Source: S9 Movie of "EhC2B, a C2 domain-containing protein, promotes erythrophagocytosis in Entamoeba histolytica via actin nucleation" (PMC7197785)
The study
The authors characterise EhC2B, which has an N-terminal C2 domain and a C-terminal proline-rich region, using binding assays, imaging of amoebae and tests with purified actin.

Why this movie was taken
It is one of a set of cell-free assays watched by TIRF microscopy, which images only a thin layer next to the glass. Purified rabbit muscle actin monomer (0.1 µM) is put in polymerising conditions on a poly-L-lysine coated glass-bottom dish. Here 0.1 µM HisEhC2B121 is added: His-tagged residues 1-121, i.e. the C2 domain without most of the C-terminal region. Companion movies use buffer alone, full-length MBP-tagged EhC2B, the formin mDia1, or MBP alone. Signal (shown in grey) is Alexa-568 phalloidin (30 nM), which labels filamentous actin. There are no cells. Single panel, labelled EhC2B121; 60X objective with 1.5X zoom; one image per minute, printed clock 0 to 30 minutes; scale bar 10 µm.

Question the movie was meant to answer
How does actin assembly proceed over 30 minutes in the presence of the C2 domain fragment, in number and growth of any filaments?

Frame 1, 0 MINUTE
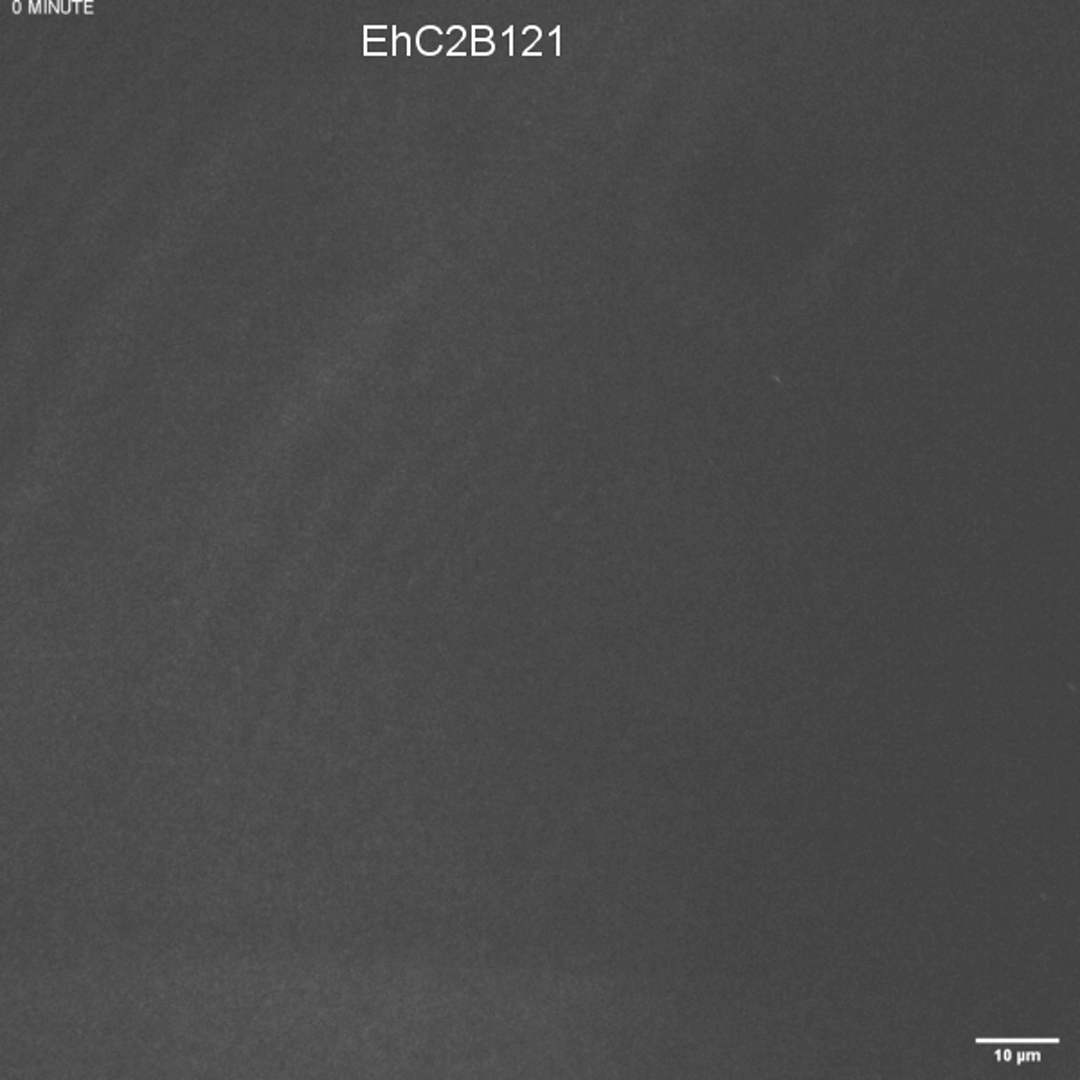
Purified actin monomers are at the start of assembly, with almost no filament yet at the glass. Actin first has to form a nucleus of two to four subunits, which usually falls apart, before it can elongate, mainly from the barbed end. At 0.1 µM this step should be very slow, because other work puts the barbed-end critical concentration for Mg-ATP actin at about that value. Phalloidin binds between subunits of the filament and slows their loss, so it reports polymer but also favours its survival. The positively charged polylysine holds filaments in the TIRF layer and may itself help nucleation.

The experiment asks whether the EhC2B C2 domain, a fold best known for calcium-dependent lipid binding, can raise filament number or growth without most of the proline-rich C-terminal region. With no cells or membranes present, any effect would have to come through actin itself, judged against the companion movies.

Now the field holds only diffuse background, probably unbound phalloidin, and the close-up shows no filament. One short speck, about 1 µm long, and a few fainter dots near one edge could be preformed oligomers, early filaments or dye aggregates; only growth would tell them apart.

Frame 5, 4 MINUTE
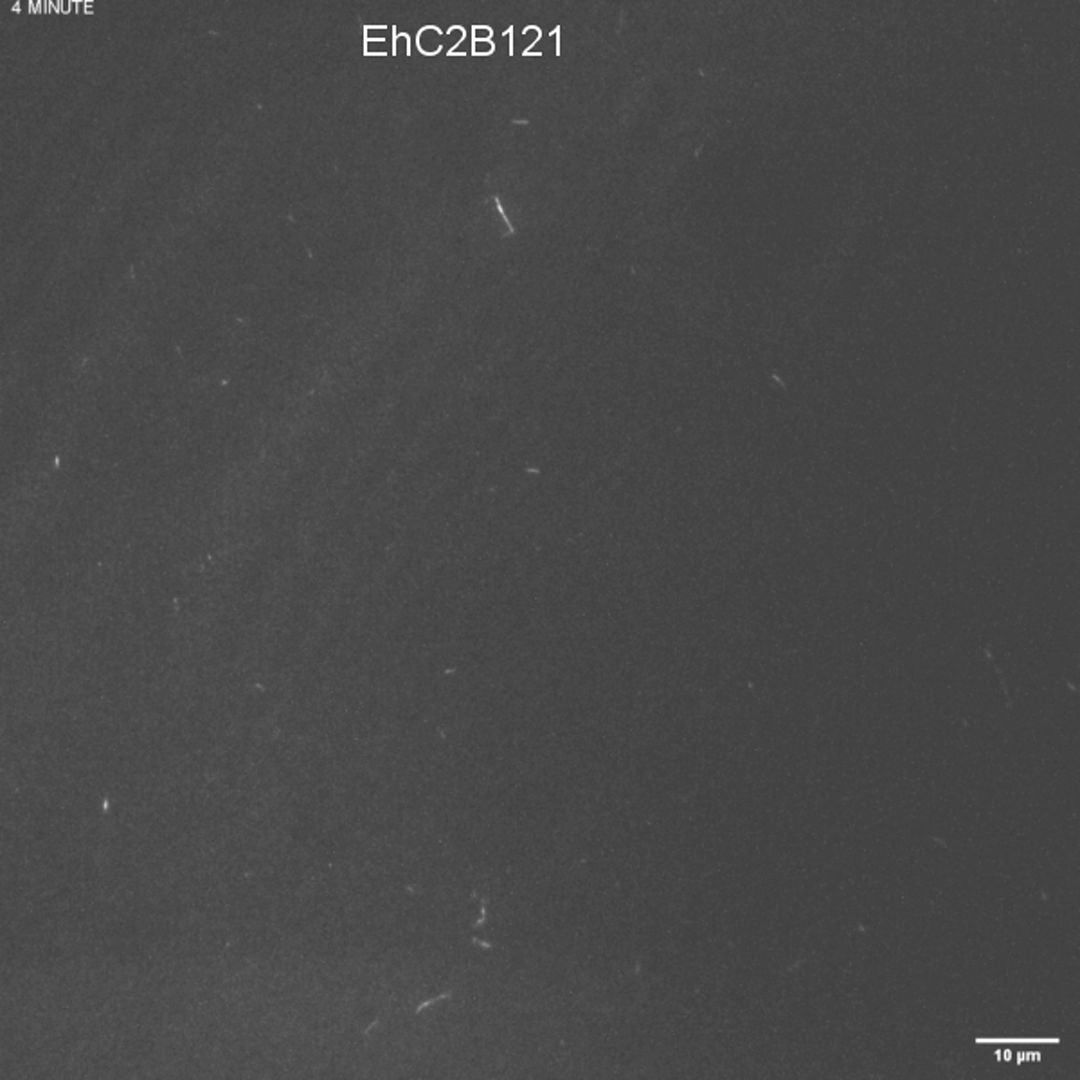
Actin polymer is now collecting at the glass, mostly by filaments arriving from solution rather than by growing in place. Nearly 50 phalloidin-positive specks and short rods appear, roughly minute by minute, and most stay put afterwards, as expected if polylysine holds them. A bright filament about 5 µm long is absent at 3 minutes and complete at 4. With typical barbed-end rate constants, 0.1 µM actin could add at most about 0.2 µm per minute even if phalloidin stopped subunit loss, so this filament very probably formed earlier and landed. Its brightness suggests two or more filaments side by side. A fainter one, about 7 µm long, also appears within one interval, at 3 minutes.

The smallest specks could be new nuclei, fragments or dye aggregates. Several of the earliest, including the original speck, roughly double in brightness by 4 minutes without getting longer, while another held speck does not change, so focus is not the reason. Phalloidin is probably still loading onto them, or further short pieces join from the side. Filament number is therefore rising, but only the companion movies can show whether the C2 fragment is responsible.

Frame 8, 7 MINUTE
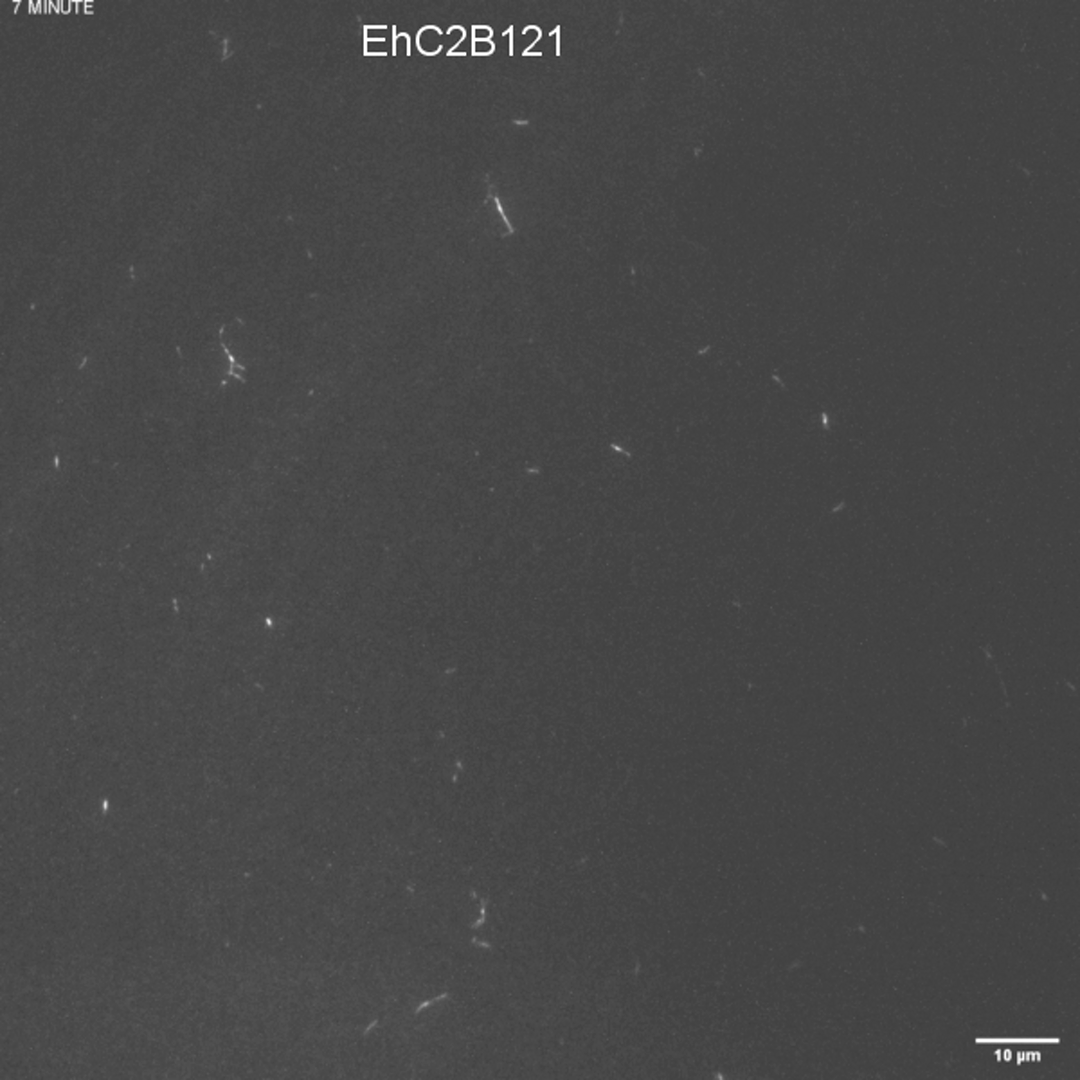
Actin polymer keeps accumulating quickly at the glass, still mainly by capture of filaments from solution. Between 4 and 7 minutes the phalloidin signal of held polymer about doubles and the pieces rise from nearly 50 to between 60 and 70. Compact specks and short rods appear at nearly full brightness within single one-minute intervals and then stay put. Filaments already held barely lengthen: the bright 5 µm one keeps its length, gaining only faint material beyond one end. A few weak specks fade, perhaps by detachment or bleaching, but arrivals clearly outnumber losses.

The new feature is a branched-looking cluster, about 8 µm long, beside a speck present at 4 minutes. Short pieces arrive first, at 5 minutes, then a bright central node with a long arm at 6, then another side arm. Several micrometres per minute is too fast for elongation at 0.1 µM, so filaments or a loose tangle probably landed and settled there. With no Arp2/3 complex listed, these are more likely overlapping or stuck filaments than true branches. The C2 fragment might cross-link them, but polylysine could also gather them; the companion movies are needed to separate these.

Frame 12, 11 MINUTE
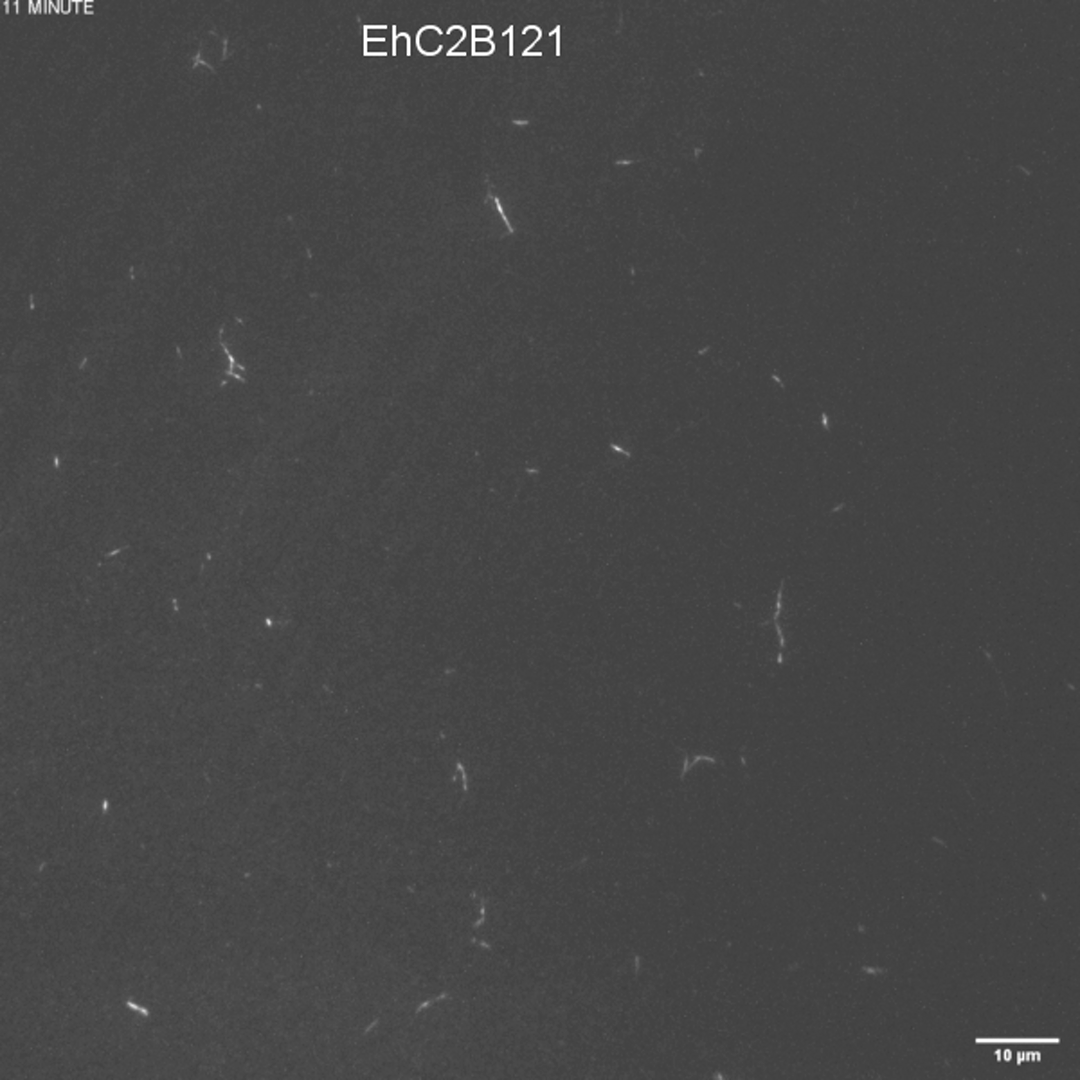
Larger actin assemblies are now reaching the glass, while filaments already held still barely lengthen, so polymer in this layer rises mainly by capture. The phalloidin signal grows by nearly half over these four minutes, faster than the number of pieces, which grows by only about a fifth. A bright rod about 3 µm long lands at 8 minutes. At 10 a small star-shaped cluster appears, and a hooked filament joins two older specks. At 11 minutes a kinked, beaded assembly about 10 µm long and a bent one of 4-5 µm appear on previously empty glass, each within one interval. The bright 5 µm filament and the branched-looking cluster keep their size.

Filaments of 5-7 µm had already landed by 4 minutes, so these arrivals do not show that single filaments in solution are lengthening. More probably filaments there join, end to end, as actin is known to do in vitro (PMC9252579), or side by side. Phalloidin-bound actin has a persistence length above 10 µm, so sharp kinks point to several joined or overlapping filaments, or to one pinned by polylysine while bent. The faint long filament has partly faded, through bleaching or partial release. None of this shows that the C2 fragment nucleates or cross-links actin.

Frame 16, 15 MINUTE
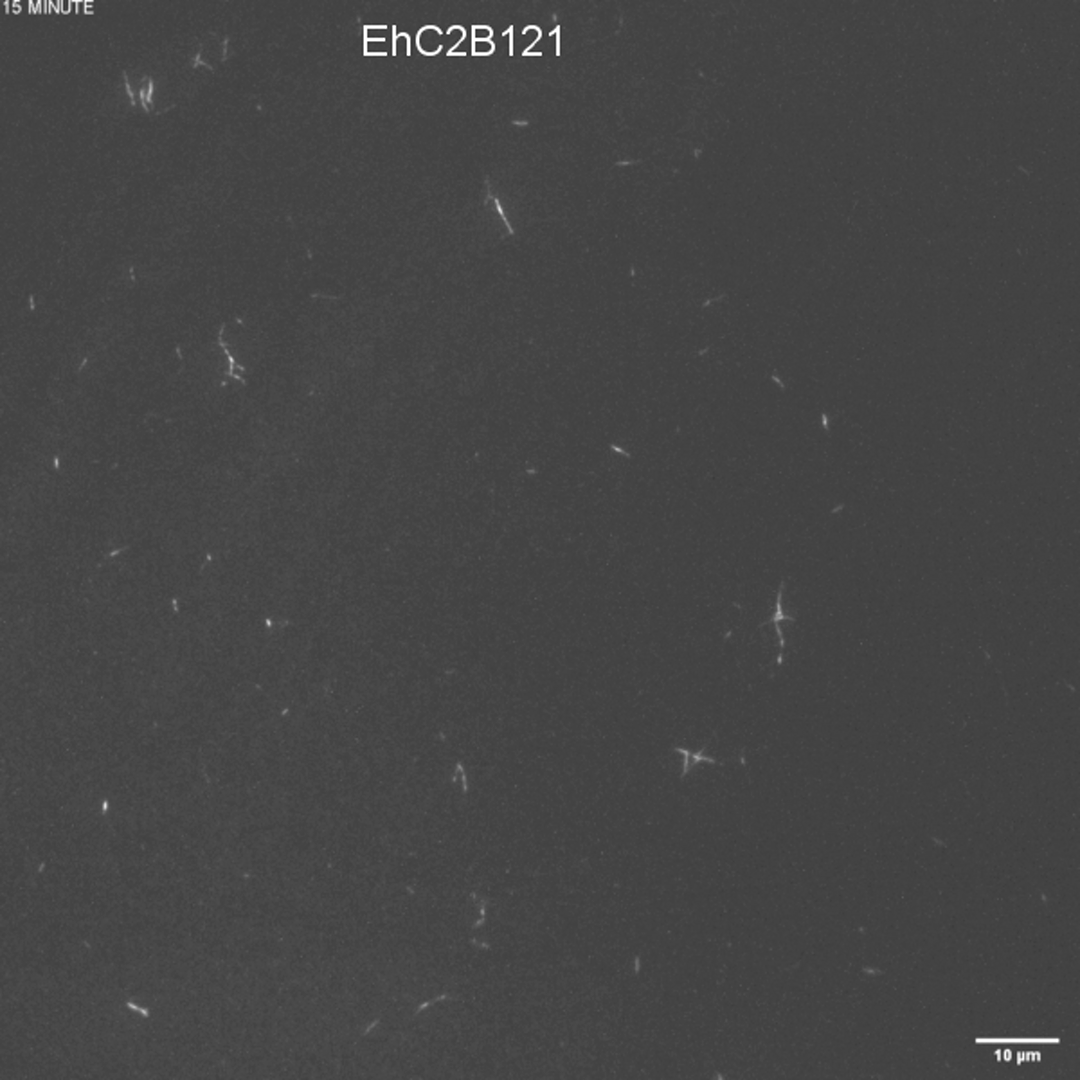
Actin in the layer now builds up mostly as multi-armed clusters, while isolated filaments barely lengthen. The upright kinked assembly gains a short crossing arm with a bright node at 12 minutes. The bent one gains a bright node at 12 and another arm by 13, and both then hold their shape to 15. A third cluster lands at 12 as two short pieces, stays so to 14, and gains several strands between 14 and 15. Total phalloidin signal rises to 12 minutes and then stops rising.

About two thirds of the new pieces appear within 1.5 µm of polymer already held, although that zone is only about 7% of the glass. Chance overlap would rarely do this. Probably each cluster is a tangle already joined in solution, whose loose arms settle into the TIRF layer one after another, or its held filaments catch others. The C2 fragment is not required: in the companion movies, actin with buffer alone also lands as large kinked clusters that gain pieces, and actin with MBP forms multi-armed tangles. Actin with phalloidin on polylysine can therefore gather by itself, though a contribution from the fragment is not excluded.

Only a few single specks and thin filaments arrive, and some older ones fade, so isolated filaments change little in number.

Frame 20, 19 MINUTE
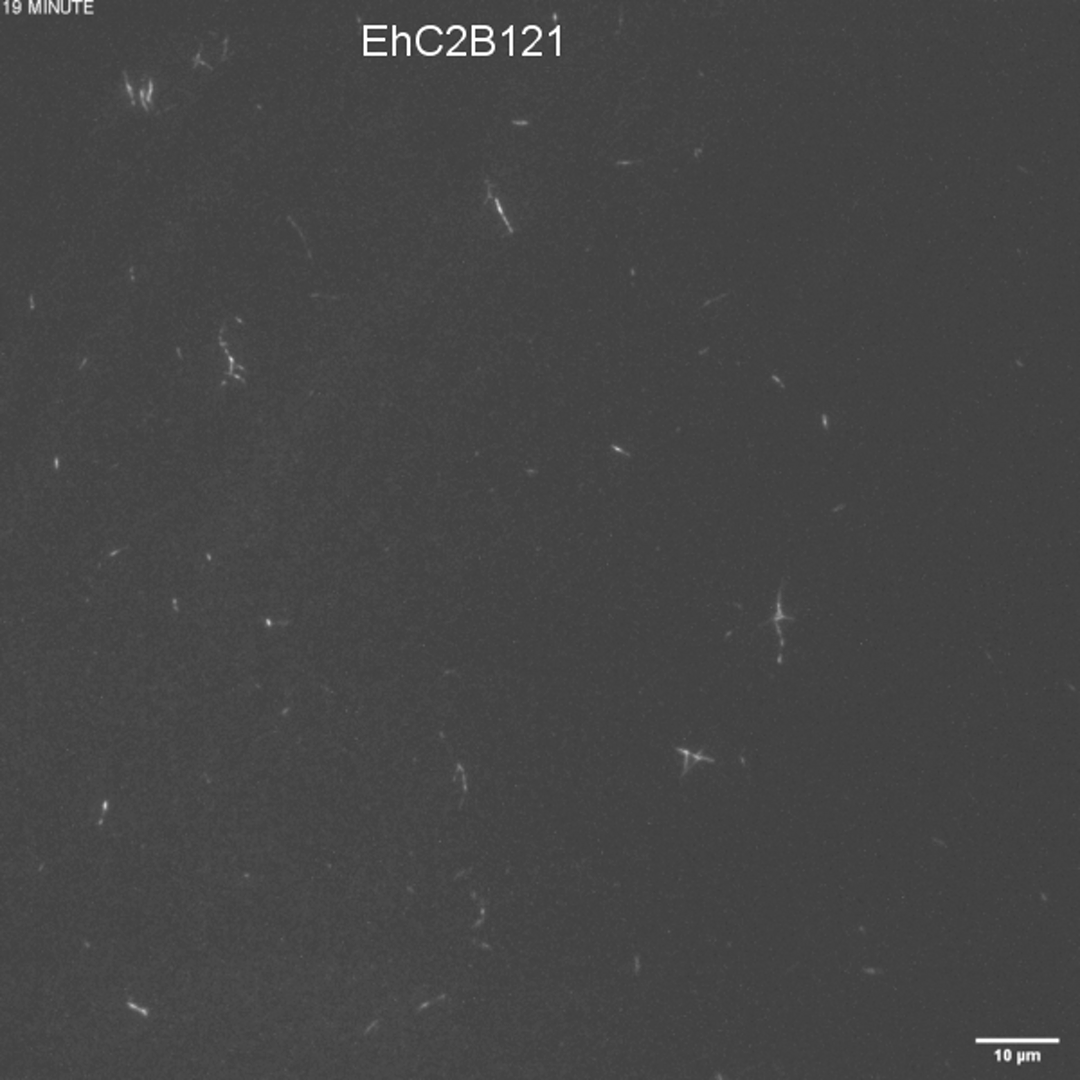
Actin assembly at the glass has nearly levelled off: captured filaments keep their length, the multi-armed clusters keep their overall form, and only a few new pieces arrive. This fits a dilute pool near the critical concentration that supplies few new filaments, though these frames cannot measure polymer in solution.

The changes that do occur start at polymer already held. A compact bright speck, stable through 18 minutes, gains a tail of nearly 2 µm by 19, ending in a second bright spot. A thin filament about 5 µm long comes into view between two specks held since at least 11 minutes, partly at 17 minutes and fully at 18. Both steps are too fast for monomer addition. The thin filament was probably already attached at its two ends, with its middle above the TIRF layer, and then settled; the tail could be a loose end settling or a passing piece caught. The branched-looking cluster also gains a bright node at the bend of its long arm at about 16 minutes.

Several thin strands and faint specks dim, by bleaching or detachment, offsetting the few arrivals. The C2 fragment is therefore not producing a burst of new filaments here.

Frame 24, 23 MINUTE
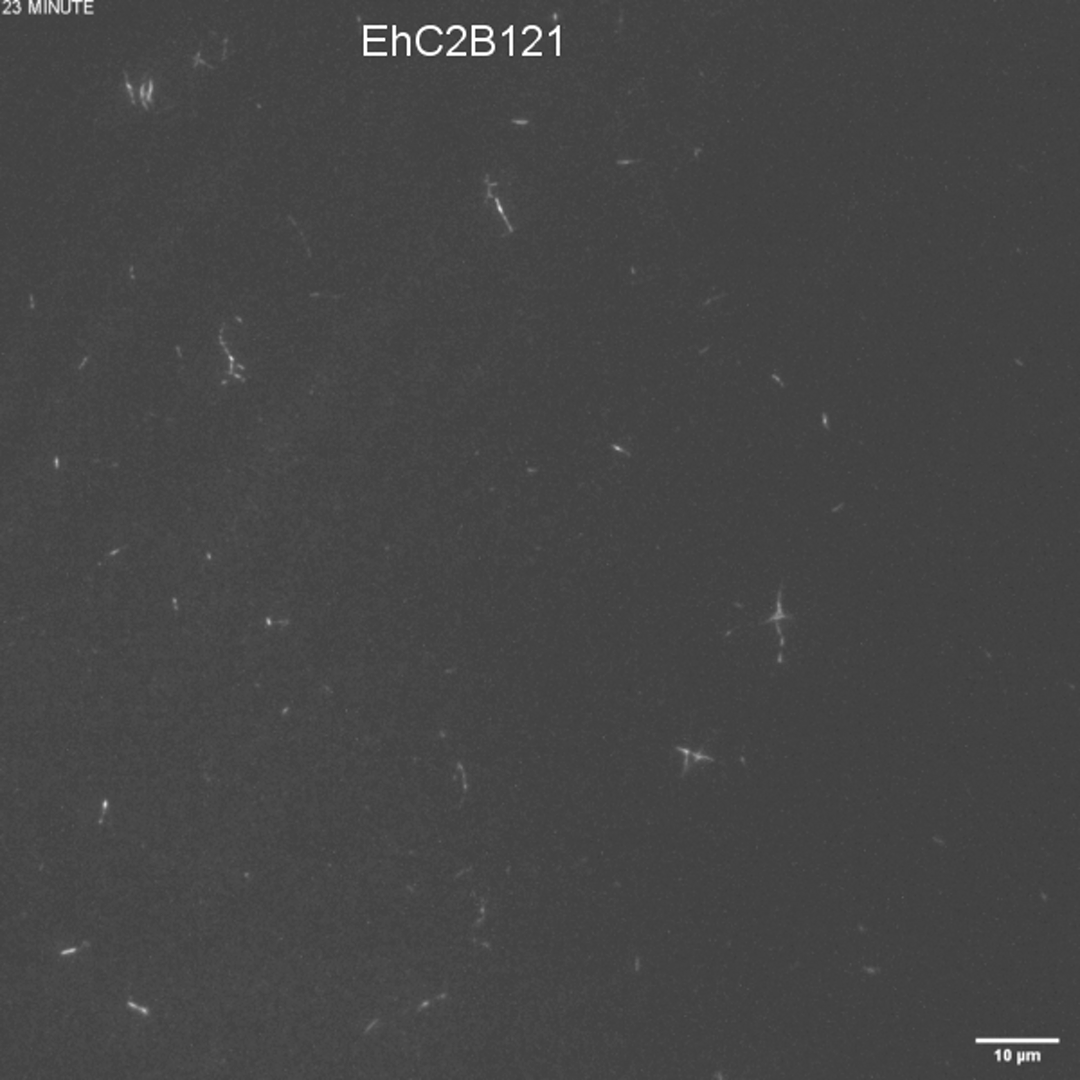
Actin assembly at the glass stays on its plateau: captured filaments persist, but almost none lengthen and few join them. Even 0.2 µm per minute would have added about 0.8 µm over these four minutes, enough to notice, yet isolated rods keep their length. Their ends are probably near balance with the remaining monomer, or hindered by tight polylysine binding.

The clear event is a bright rod about 2 µm long that is absent at 21 minutes, complete at 22 and unchanged at 23. It sits beside a faint speck already held there, so again polymer arrives next to polymer, either caught in passing or settling from a tethered end. Its brightness suggests bundled filaments. The long bright filament also shows a more distinct kinked strand beyond one end, while the multi-armed clusters hold their form.

A few thin strands and specks dim further. The C2 fragment still produces no wave of nucleation or visible elongation in this layer.

